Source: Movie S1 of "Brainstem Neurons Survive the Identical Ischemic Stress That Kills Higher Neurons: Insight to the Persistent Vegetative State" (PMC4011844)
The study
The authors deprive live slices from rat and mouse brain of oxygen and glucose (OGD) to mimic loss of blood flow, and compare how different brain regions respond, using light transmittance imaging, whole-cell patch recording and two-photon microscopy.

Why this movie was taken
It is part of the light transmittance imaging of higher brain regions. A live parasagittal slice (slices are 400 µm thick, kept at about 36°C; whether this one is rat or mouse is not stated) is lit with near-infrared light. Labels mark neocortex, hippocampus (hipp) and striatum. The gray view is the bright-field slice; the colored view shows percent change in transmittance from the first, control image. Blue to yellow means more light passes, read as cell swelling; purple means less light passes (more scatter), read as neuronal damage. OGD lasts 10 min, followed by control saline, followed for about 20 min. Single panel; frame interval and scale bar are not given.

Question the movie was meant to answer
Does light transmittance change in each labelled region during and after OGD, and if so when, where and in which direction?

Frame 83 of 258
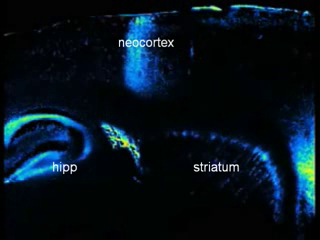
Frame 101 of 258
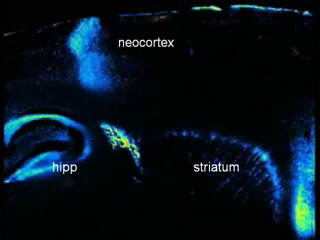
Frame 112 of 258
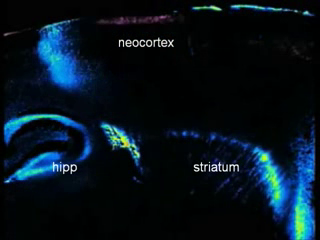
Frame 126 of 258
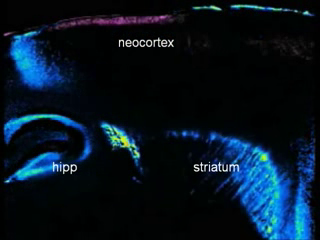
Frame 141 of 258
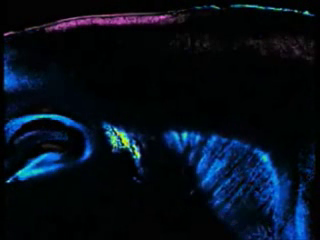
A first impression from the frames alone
Cortical depolarization probably invades striatum across a white-matter strip. Seen: weak swelling bridges the strip from the cortical side, the striatal margin facing it ignites around frames 109-112, and swelling then spreads inward. White matter between cortex and hippocampus shows no such bridge. Inference: a narrow or cell-containing part of the strip lets K+ or glutamate recruit striatum. The margin already showed a slowly changing signal, so independent ignition remains possible.

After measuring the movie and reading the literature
Striatum ignites where swollen cortex lies closest
In one brain slice starved of oxygen and glucose, the striatum began its wave of swelling at the spot where already swollen frontal cortex lies closest, but the movies cannot tell whether the cortex set it off or the striatum ignited by itself.

The test that would decide cause, cutting the strip or removing cortex, cannot be run on movies, and the one other movie went against the first reader's reading. What follows rests on one ignition event in one slice.

The sequence is real. Swelling descends the frontal cortical limb, whose edge then stands some 8 px from a striatal margin that was bright from the start. The dark strip between slowly brightens from frame 96; by frames 103-105 a focus has formed near x=283, y=190; from frame 108 an expanding ring enters the striatum. All 54 of the first risen pixels at frame 101, and 200 of 246 at frame 103, face the narrow gap; none is deep in striatum until frame 108. Cortical brightness is flat or falling meanwhile, so stray light does not explain it.

The place matches strip width. Gaps of 7-9 px light first, 12 px gaps later, and 4 of 4 rows of 17-22 px show nothing at the local threshold, although a looser definition lets two such rows fill late. Beneath dorsal cortex, where the gap is 36-44 px, 5 of 5 columns stay silent and striatum ignites only later, by sideways spread. Width is confounded with the shape of the margin.

The order is weaker. The gap leads the striatal edge in 8 of 12 rows, but only 5 of 12 if the frame-96 step is removed; half-rise is simultaneous across 10 px. A travelling front inside the strip is therefore not resolved.

Other evidence favours self-ignition. In Movie S2 (ouabain), margin points from 8 to 110 px from the cortical contact half-rise together at frames 47-51. Table 1 of the paper gives striatal neurons an AD onset of 287 +/- 23 s (n=10), well before the ~9 min here. PMC8094470 reports striatal depolarisation in 9/9 OGD slices, with foci 138 +/- 59 s after cortex, and cortical invasion at the ventral tip in 3 hypo-osmotic slices.

I put self-ignition at 47%, recruitment across the strip at 40% and an optical or geometric effect at 13%. The source legends give the order of regions, and for S2 cortex "then" striatum; Figs 1-3 and Table 1 do not show the crossing. What is left as new is small: in one slice, the ignition site coincides with the narrowest part of the strip. Mechanism is untested.

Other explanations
1) Recruitment by cortex across the narrowest strip (K+, glutamate or a grey bridge), about 40%. For: focal site, gap signal first in 8 of 12 rows, no gap signal in 17-22 px rows at the local threshold or in 36-44 px columns. Against: the order weakens to 5 of 12 when the baseline is moved; not repeated in S2. The deciding tests (cut strip, remove cortex, K+ electrodes, histology) cannot be run on movies.
2) Optical or geometric effect in the strip: oblique boundary in a 400 um slice, or swelling, about 13%. For: strip only 7-12 px wide. Against: strip rises while neighbouring cortex is flat or falling, and is dark beside equally bright cortex elsewhere.
Also: narrow gap and convex striatal margin coincide, so width cannot be separated from a locally vulnerable margin; neighbouring rows are not independent, so the rank correlations (0.88-0.94 for the gap) are descriptive only. The first reader's hippocampal contrast is uninformative, since hippocampus had already depolarised.

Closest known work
PMC8094470 (passages opened): rat coronal slices. Same: striatum after cortex under OGD (9/9 slices, 138 +/- 59 s), and cortical SD invading striatum at one local site, the ventral cortical tip, in 3 slices under hypo-osmotic medium; the abstract also says invasion occurred under HM or OGD. Different: rostral site in a parasagittal slice and its match to strip width, not in the passages read.
PMC3819273 (passages opened): same group, AD through neocortex, striatum, hippocampus, thalamus; no crossing described there.
PMC12867824 (opened): no mention of striatum. PMC5736969 (abstract only).

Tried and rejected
Light spill from cortex: not supported. Frame-wide haze as the whole cause of the f96 rise: rejected, but moving the baseline weakens the order. Early pixels at f96-99 at y161-179, x256-271 looked like prior striatal ignition; they are slow drift of an already bright texture, and ignite only at f108-112. My first statement that gaps of 18 px or more never fill was too strong. Movie S2 as a repeat: rejected. Gap rows at y>=214 discarded because the edge finder fails.

